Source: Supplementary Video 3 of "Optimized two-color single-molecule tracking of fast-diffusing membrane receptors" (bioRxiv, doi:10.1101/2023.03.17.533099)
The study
The authors test how parts of a TIRF microscope setup (cover glass, immersion oil, medium, dyes, anti-bleaching additives) affect single-molecule imaging, and apply this to two-color tracking of membrane receptors in living cells.

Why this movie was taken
It is the tracking analysis of one channel of a simultaneous two-color recording. Living SK-N-BE(2) human neuroblastoma cells carry S6-tagged p75NTR receptors, labelled one dye per receptor with a mix of Atto 488 and Atto 565. They were grown on standard D263M cover glass. Only the Atto 565 channel is shown, in greyscale: bright spots are labelled receptors on the basal membrane. A mask blackens everything outside the selected cell area. Red marks are the tracking overlay; red lines are trajectories reconstructed with u-track software. The number at top left is the frame number (1 to 250). Integration time was 40 ms and frame time 56 ms, so about 14 s in all. Camera pixel 0.16 µm; the caption gives a 5 µm scale bar, not evident in the two frames seen.

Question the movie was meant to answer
How do individual Atto 565-labelled p75 receptors move on the membrane, and can they be followed over time in this channel on standard glass?

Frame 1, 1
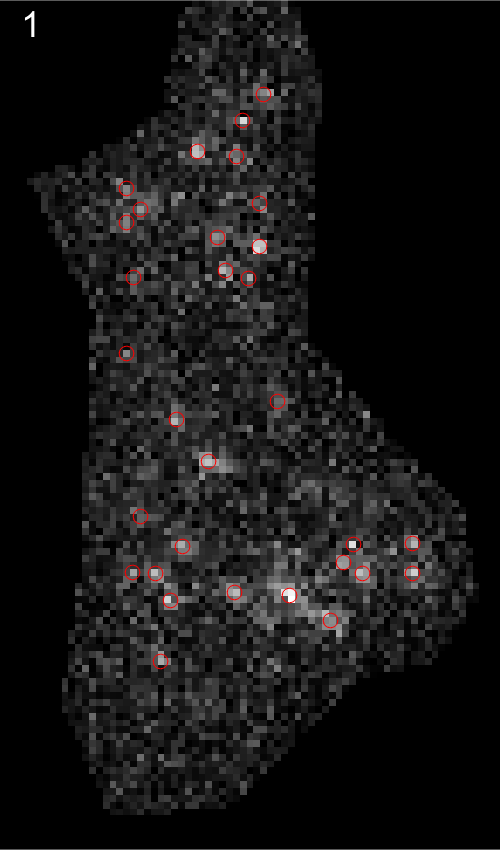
The system is the basal plasma membrane of a living SK-N-BE(2) neuroblastoma cell carrying p75NTR, a single-pass receptor of the TNF receptor family that binds neurotrophins and their precursors and, with partners such as Trk receptors and sortilin, steers neurons toward survival or death. In other single-particle studies, membrane receptors of this kind diffuse laterally within the bilayer, slowed or trapped by the cortical actin skeleton, by binding partners or by endocytic sites. The recording will probe that motion one molecule at a time. Each receptor's S6 tag carries one dye, so receptors bearing Atto 488 and any unlabelled ones are invisible here.

At the start, receptors are sparsely scattered over the roughly 20 µm length of membrane in view. About thirty are detected, mostly far enough apart to be followed individually, though a few close groups could confuse linking. Most are dim, as expected for single dyes. A few are much brighter, notably one in the wide lower part of the cell, which could be several receptors together or a dye aggregate. The haze around it is probably out-of-focus fluorescence, perhaps from internalised receptor. No trajectories exist yet, so mobile and immobile receptors cannot be told apart.

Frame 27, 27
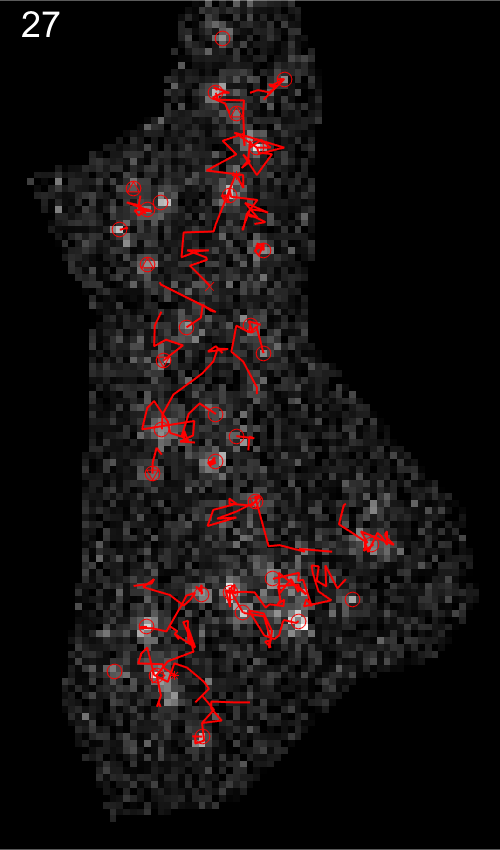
Most p75NTR receptors are mobile: over about the last second, the longest stretch a trail shows, they wander along irregular, often back-tracking paths spanning roughly 1–3 µm. With no common direction among neighbours, this fits thermal diffusion within the bilayer better than cell drift or motor transport. A minority barely move. One receptor near the middle of the cell, another in the wide lower part and a third at the right margin of the upper cell have stayed within about 0.2–0.3 µm since the start. The actin cortex, an endocytic site or partner proteins could hold them. Dye stuck to the glass would look similar, and the unmasked recording of this field does show a fixed spot on bare glass. A few straight steps of over 1 µm are implausibly fast for a receptor and are probably linking errors or bridged gaps.

Just over thirty receptors are detected, but many tracks have ended and others begun, through bleaching, blinking, missed detections or real arrivals and departures. The bright signal in the wide lower part shifts by several hundred nanometres between frames and fades after about 0.3–0.4 s, which argues against the stationary dye aggregate I suggested; brief overlap of receptors or a passing vesicle is more likely.

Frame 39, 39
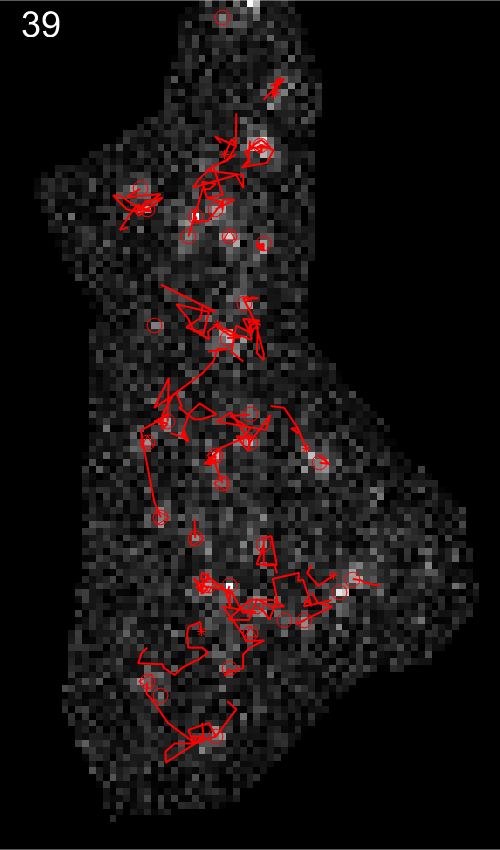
Over these roughly 0.7 s, p75NTR keeps diffusing with no shared direction, and a neighbour seems to overlap the fixed receptor near the middle of the cell. The spot there keeps its place while it brightens, then loses more than half its signal within about 0.2 s. A track leads away from it by more than half a micrometre, while a dimmer receptor is still detected at the same position. A second receptor probably met the fixed one briefly and then left, although a dye bleaching at the site beside an unrelated neighbour could look the same. Because the site itself does not move, this cannot separate a membrane hold from dye stuck to the glass.

Other receptors remain confined: the one at the right margin of the upper cell has barely moved, and the lower site is still occupied. In the left-hand lobe, a receptor shuttles within about 1 µm, perhaps limited by the cell edge or cortex. Elsewhere, a receptor right of centre covers about 1.5 µm in a few frames; so short a run does not require motor transport. Bright groupings in the crowded lower region disperse within a few frames, suggesting chance proximity rather than stable clusters.

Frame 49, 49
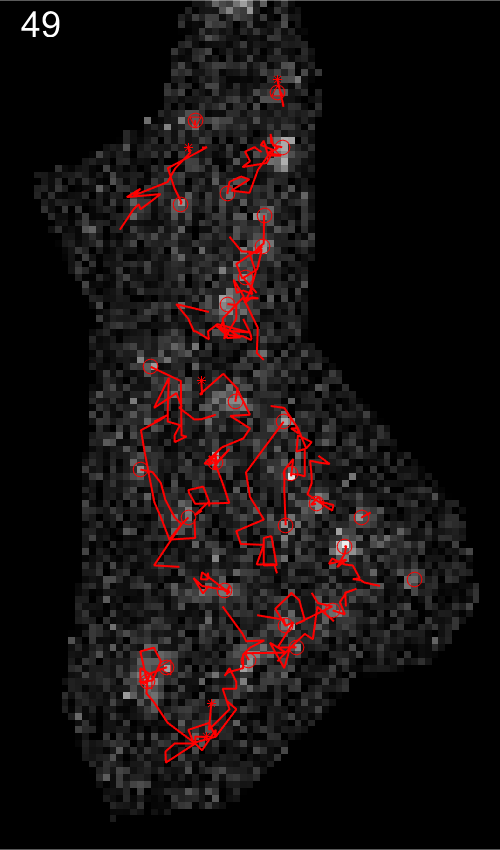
P75NTR still diffuses without common direction, and over these roughly 0.6 s individual receptors seem to switch between wandering and pausing. The fixed receptor in the wide lower part stays within about 0.1–0.2 µm, at the position it has had since the start. Its trail begins at a paused neighbour about half a micrometre away, which was probably linked to it by mistake; the fixed spot itself has not hopped. Near the right-hand bulge, another receptor lingers within about 0.6 µm and brightens, perhaps by overlapping a second receptor.

The fast run right of centre does not continue: tracks there reverse or drop about 1 µm and then slow, as expected of a random walk. The left-lobe track reaches about 2 µm toward the cell body, so the 1 µm limit I suggested was at most temporary. Long straight steps right of centre probably join different receptors. The number detected has not fallen, so bleaching is not yet obvious from the tracks.

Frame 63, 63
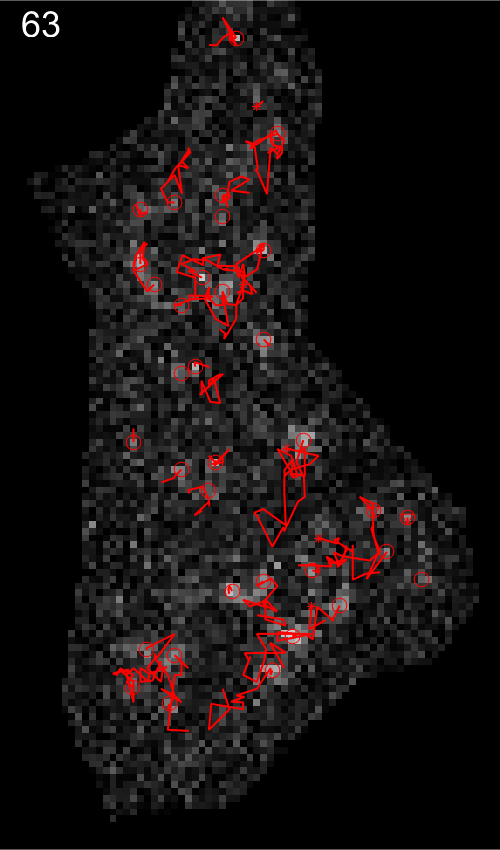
P75NTR stays laterally mobile over these roughly 0.8 s, while a few membrane sites keep a receptor nearly fixed. The receptor near the middle of the cell remains within about 0.1–0.2 µm. The lower one also stays within about 0.2 µm at its original place; its old track ends and a fresh one begins there although the spot never disappears, so the restart is a tracking break rather than an exchange that can be seen. Binding to the cortex, partners or an endocytic site could explain both holds, but stuck dye remains possible for either.

The brightening near the right-hand bulge peaks and then resolves within about 0.2 s into separate receptors roughly 1 µm apart, supporting brief overlap rather than a stable cluster. In the upper cell, a nearly immobile receptor is lost without a traced departure, probably bleached, blinking or missed. About thirty-five receptors are detected, but many central tracks are new and short, so turnover limits how long each receptor can be followed.

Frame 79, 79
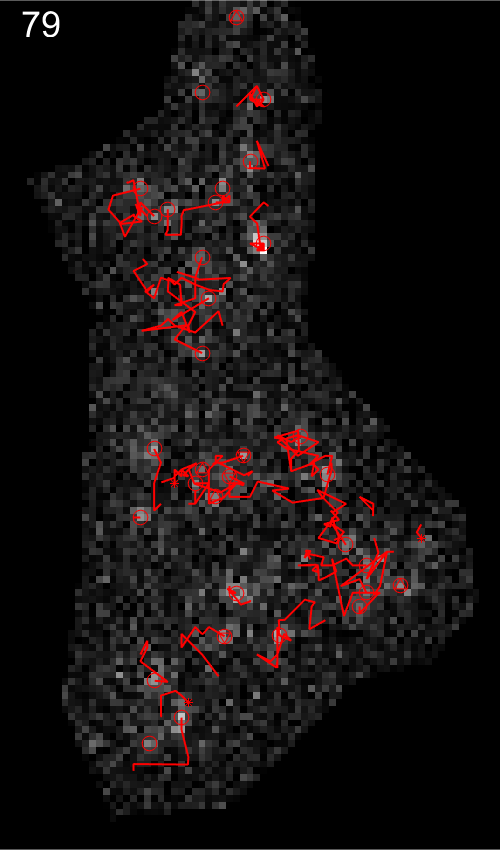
P75NTR keeps diffusing over these roughly 0.9 s, and mobile receptors pass close to fixed ones without displacing them. At the lower site a receptor stays in the same place throughout. A neighbour comes within about half a micrometre, to the side facing the right-hand bulge, and the two are briefly detected side by side. The track that appears to end there, and the new one that appears to move in, are therefore better read as links switching between a fixed receptor and a visitor than as release and recapture.

Near the middle of the cell, several receptors mingle within about 1–1.5 µm, which makes links ambiguous, but a dim spot persists among them at the earlier fixed position. Another site, at the right margin of the upper cell, has a receptor detected within about 0.3 µm throughout. It brightens, dims and brightens again, perhaps through brief overlap with visitors. Cortex, partners or endocytic sites could hold all three, and stuck dye is not excluded.

The crowded lower group has dispersed, with several tracks lost, and the long straight step near the bottom is probably a linking error. Detections remain at about thirty-five, so replacement still offsets losses.

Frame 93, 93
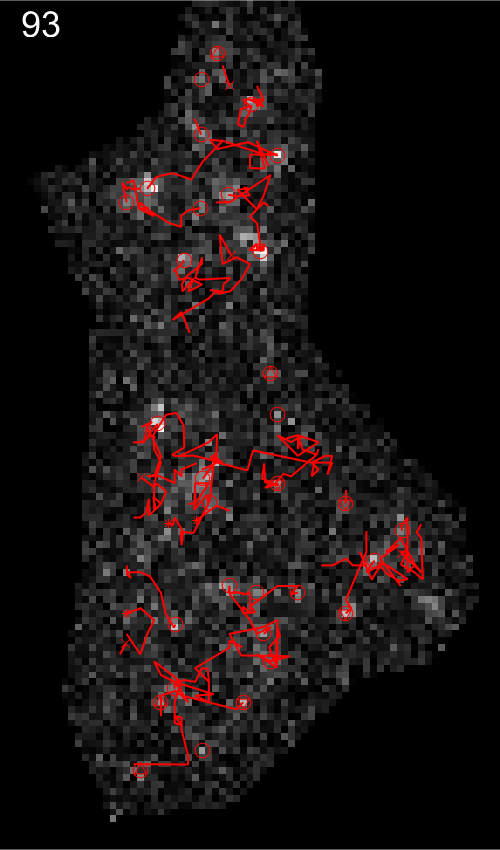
P75NTR keeps diffusing over these roughly 0.8 s, while the earlier holding sites keep a receptor. At the right margin of the upper cell a bright receptor stays within about 0.2 µm throughout, so this is one of the most persistent holds so far. Cortical, partner or endocytic-site binding could explain it, and stuck dye is not excluded.

At the lower site two receptors are detected about half a micrometre apart for at least 0.2 s. Then the neighbour moves off by about 1 µm while the fixed one remains within about 0.2 µm of its original place. This is a close pass beside a held receptor; the neighbour is not seen to be captured or released.

Near the right-hand bulge, a brightening again fades within about 0.2 s as separate receptors become detectable, fitting overlap rather than a stable cluster. The roughly 3 µm sweep across the upper cell into the left lobe is probably a linking error: it would need unusually fast motion for a membrane receptor. About thirty-five receptors are detected, so bleaching has not visibly depleted them.

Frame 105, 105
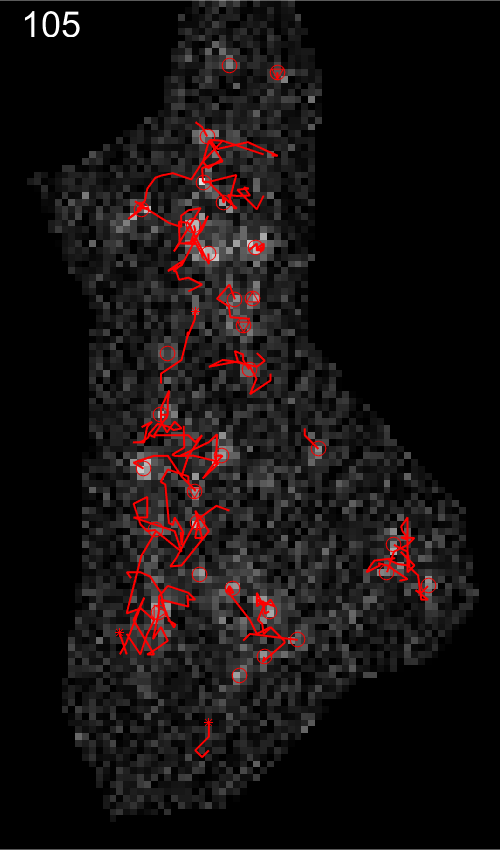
P75NTR mobility is unchanged over these roughly 0.7 s, and two holding sites keep a receptor while neighbours wander nearby. The receptor at the right margin of the upper cell and the one at the lower site each stay within about 0.2 µm. Next to the lower one, another receptor explores an area of less than about 1 µm without being visibly captured, so proximity alone does not hold a receptor. Both sites could be cortical, partner or endocytic binding, and stuck dye remains possible at either.

Most tracks near the bottom of the cell vanish within about 0.1 s with no traced exit, which points to bleaching, blinking or missed detection rather than receptors leaving together. One new receptor is followed there only briefly.

The nearly empty neck now contains several tracks. One covers about 2 µm in a few frames, which could be fast diffusion or a linking error. The right-hand bulge brightens and fades again as before. About thirty-five receptors are detected, now fewer near the bottom.

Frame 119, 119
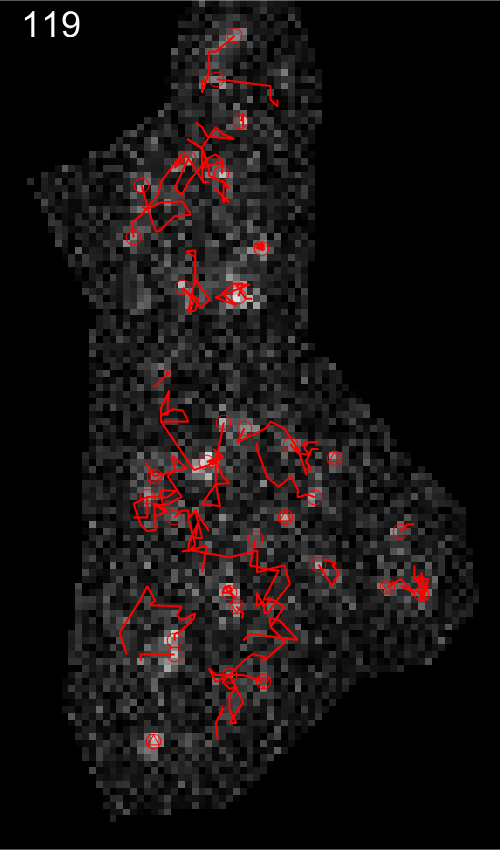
P75NTR remains mobile over these roughly 0.8 s, and its encounters look brief. Right of centre, two receptors about half a micrometre apart converge into one much brighter spot, which is dim again within about 0.2 s. Chance overlap fits better than a lasting dimer, though a short-lived pairing cannot be excluded at this resolution.

The receptors at the right margin of the upper cell and at the lower site stay within about 0.2–0.3 µm. Near the middle of the cell, the fixed spot goes dark for about 0.2 s and then returns in the same place, as a blinking dye or a quick exchange would. In the unmasked recording of this field, a fixed spot appears abruptly on bare glass outside the cells at about clock 110, so dye can stick to the glass here and immobility alone does not prove a membrane hold. Beside the lower site, the wandering neighbour brightens as tracks meet, then is lost. At the edge of the right-hand bulge, a receptor now lingers within about half a micrometre, possibly another holding site.

Receptors are again detected near the bottom, so the earlier loss there was only temporary. The long path from centre to bottom probably joins several receptors. About thirty-five are detected.

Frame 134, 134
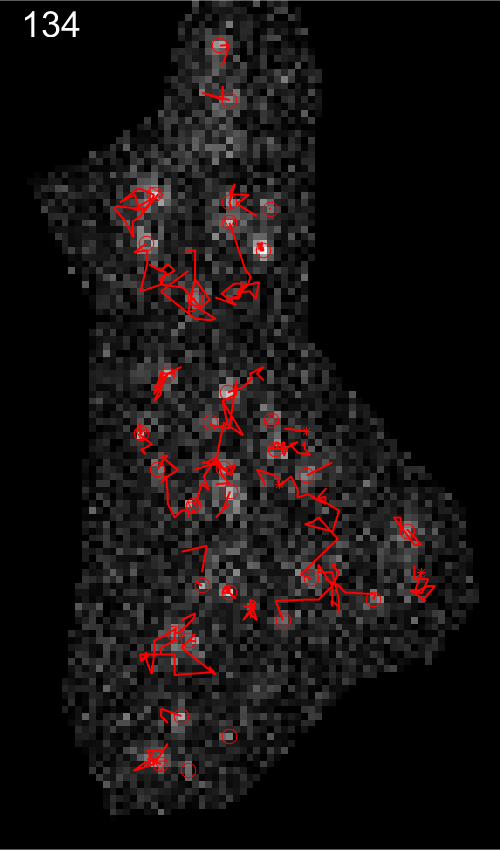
P75NTR keeps diffusing over these roughly 0.8 s, and receptors meet and part without forming visibly lasting clusters. Between the lower holding site and the right-hand bulge, several come within about 0.5 µm of each other, then lie more than 1 µm apart within about 0.4 s. Near the middle of the cell, the fixed spot is bright for roughly half a second, falls to less than half that signal within about 0.1 s, and receptors become detectable lower down. A neighbour overlapping the fixed receptor and then leaving would fit, as would bleaching or blinking of one of several dyes.

The receptors at the right margin of the upper cell and at the lower site remain fixed. Beside the lower one, a neighbour lingers about 0.5–0.8 µm away, perhaps in a separate small compartment, and is undetected at the end. The receptor at the bulge edge now ranges nearly 1 µm, weakening the holding site I suggested there.

A diffuse glow left of centre fades within about 0.3 s, perhaps from a passing vesicle or blurred receptors. About thirty-five receptors are detected.

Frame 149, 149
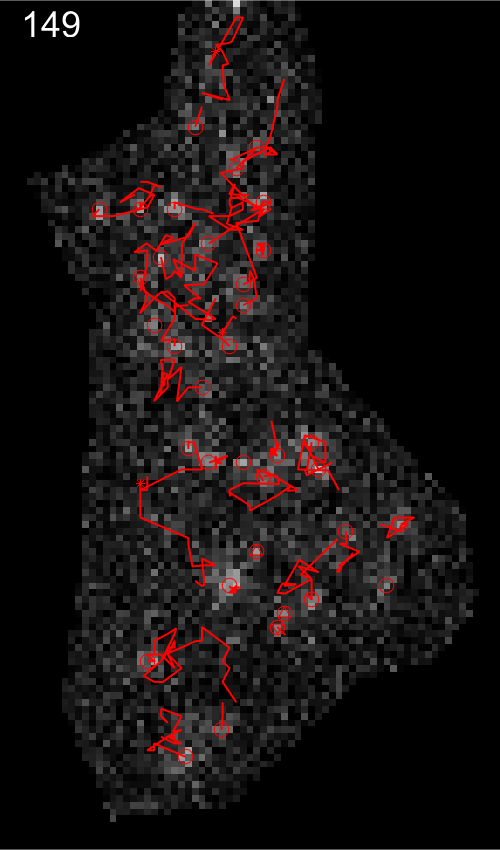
P75NTR keeps diffusing over these roughly 0.8 s. Somewhat more receptors are detected in the upper cell than at the last time point, nineteen against twelve, but averaged over neighbouring frames the gain is only about three and lies within the earlier range. Their paths there turn back on themselves in all directions, so this is ordinary fluctuation through wandering, blinking and fresh detections, not recruitment.

The lower site still holds a receptor within about 0.2–0.3 µm. A second is detected about 0.3–0.4 µm away, then only one remains, amid a brighter, broader glow. That fits two or more receptors overlapping in the same patch, although a vesicle just beneath the membrane could also blur the signal. The receptor at the right margin of the upper cell also stays put.

Right of centre, a receptor lingers within about 0.3 µm for nearly half a second, brightens sharply, then dims within about 0.1 s, again favouring overlap over lasting pairing. The bulge-edge track is lost, further weakening the hold proposed there. Total detections remain at about thirty-five.

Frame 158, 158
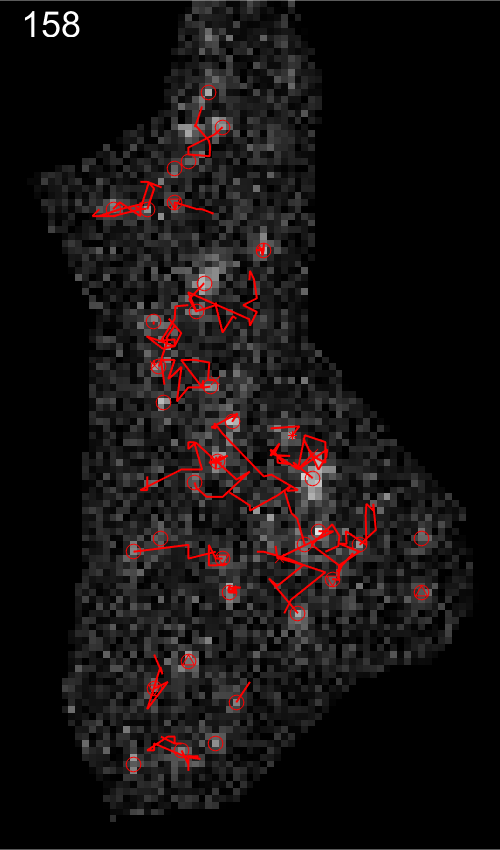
P75NTR keeps diffusing over these roughly 0.5 s, and the brief excess of receptors in the upper cell is gone, as several tracks in its middle end and detections spread up into the neck and down through the cell. That fits chance redistribution, blinking and missed detection rather than recruitment.

At the lower site, the broad glow fades within about 0.1 s while one receptor stays within about 0.2 µm, as expected if a visitor or vesicle left and the held receptor remained. The receptor at the right margin of the upper cell is also still fixed. Near the middle of the cell, a spot is repeatedly redetected at the position occupied since the start, so one intermittently detected receptor is the simplest reading, though successive visitors are possible. At the base of the left lobe, a receptor is now found within about 0.3 µm in most frames, perhaps a new hold.

Right of centre, several receptors mingle and a bright, elongated signal now spans about 1 µm, probably neighbours overlapping or a receptor moving during the exposure. The long straight steps there and toward the left edge may be linking errors. About thirty-five receptors are detected, so bleaching still causes no clear depletion.

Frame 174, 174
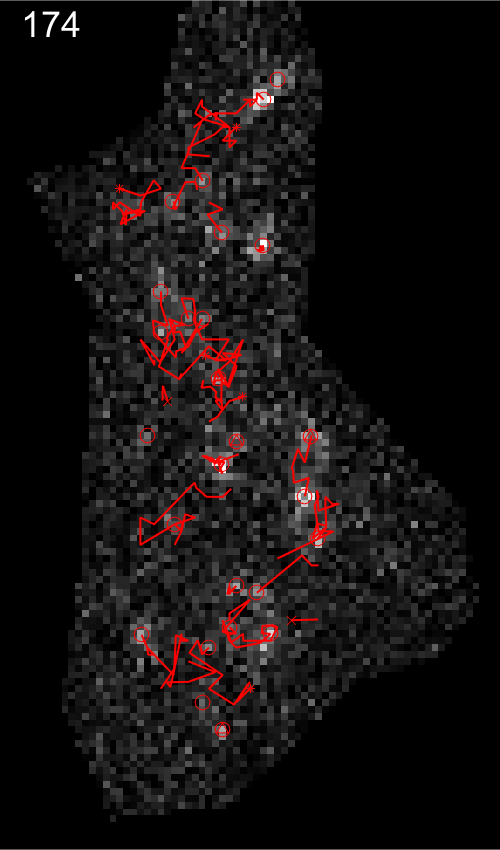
P75NTR keeps diffusing over these roughly 0.9 s, and the fixed receptor near the middle of the cell again brightens without leaving its place. It is found within about 0.4 µm throughout. Its spot roughly doubles in signal and then partly dims, and a second receptor becomes detectable about 0.7 µm away, which fits a visitor overlapping it, though the visitor's arrival is not traced.

The receptors at the right margin of the upper cell and at the lower site also stay within about 0.2–0.3 µm, and the margin spot only fluctuates within its usual brightness. The receptor at the base of the left lobe is still held. Near the lower site neighbours come within about 0.5 µm without being visibly captured.

Right of centre, the elongated signal fades within about 0.2 s, as transient overlap would, and receptors there disperse. Another left-lobe receptor covers about 1 µm before being lost. Detections are just under thirty in this frame, with the bulge empty; the number varies by several from frame to frame, so this alone is not evidence of bleaching.

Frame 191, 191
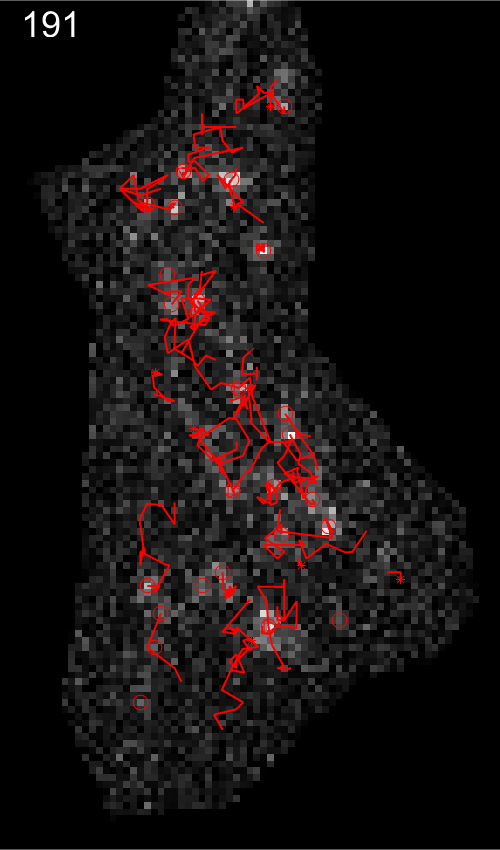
P75NTR keeps diffusing over these roughly 0.95 s, and two fixed sites are crossed by neighbours but not emptied. Near the middle of the cell, the bright fixed spot dims within about 0.3 s and tracks then loop over 1–1.5 µm around it, yet a dim spot persists at the same position. A visitor probably left, or one of several dyes bleached, while a fixed receptor stayed. At the lower site, a receptor stays within about 0.2 µm; in the last frame a neighbour is detected about 0.4–0.5 µm away while signal remains at the site, so the apparent step outward is probably a switched link. The upper-cell margin receptor remains fixed.

A receptor entering from the bulge covers about 2 µm in roughly 0.35 s, then turns back and lingers, again resembling a random walk if the links are right. Right of centre, a bright signal compacts and disperses within about 0.2 s, favouring overlap. A broad glow newly surrounds a receptor below, perhaps from overlapping receptors or a vesicle. Detections are back to just over thirty, so the lower number before was fluctuation.

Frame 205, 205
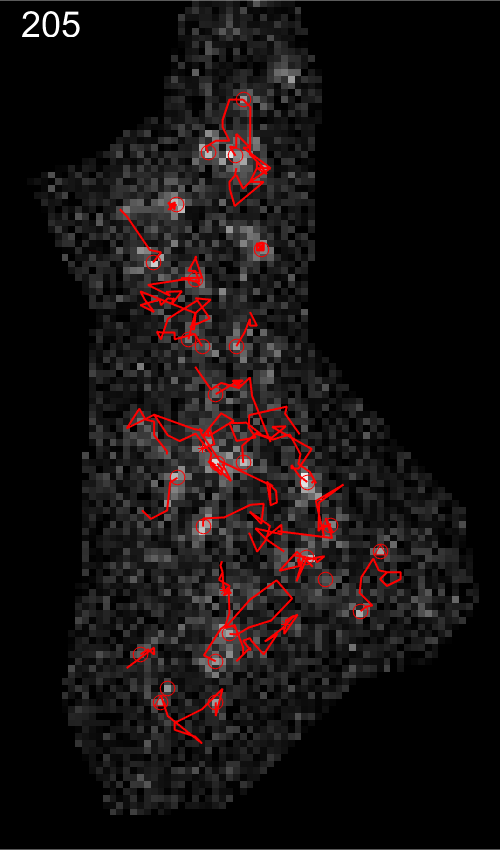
P75NTR keeps diffusing over these roughly 0.8 s while the fixed sites stay occupied. At the lower site, neighbours are detected on both sides within about half a micrometre and the tracks jump between them, but a spot remains at the original position, dimmer near the end. In the last 0.1 s the track runs about 1 µm away and the site is missed in the final frame. Another receptor was already detected near that endpoint, so a switched link and one missed detection explain this better than escape.

The upper-cell margin receptor remains fixed. At the base of the left lobe, a receptor is found within about 0.3 µm throughout, continuing the hold seen there before. Near the middle of the cell, tracks still wander over 1–1.5 µm, but in the last 0.4 s the fixed spot itself regains its former brightness at the same position, as renewed overlap or an unblinking dye would.

The broad glow below fades within about 0.1 s, and bright neighbours around the middle site disperse within about 0.3 s, favouring transient overlap. The bulge is occupied again, and detections are just under thirty.

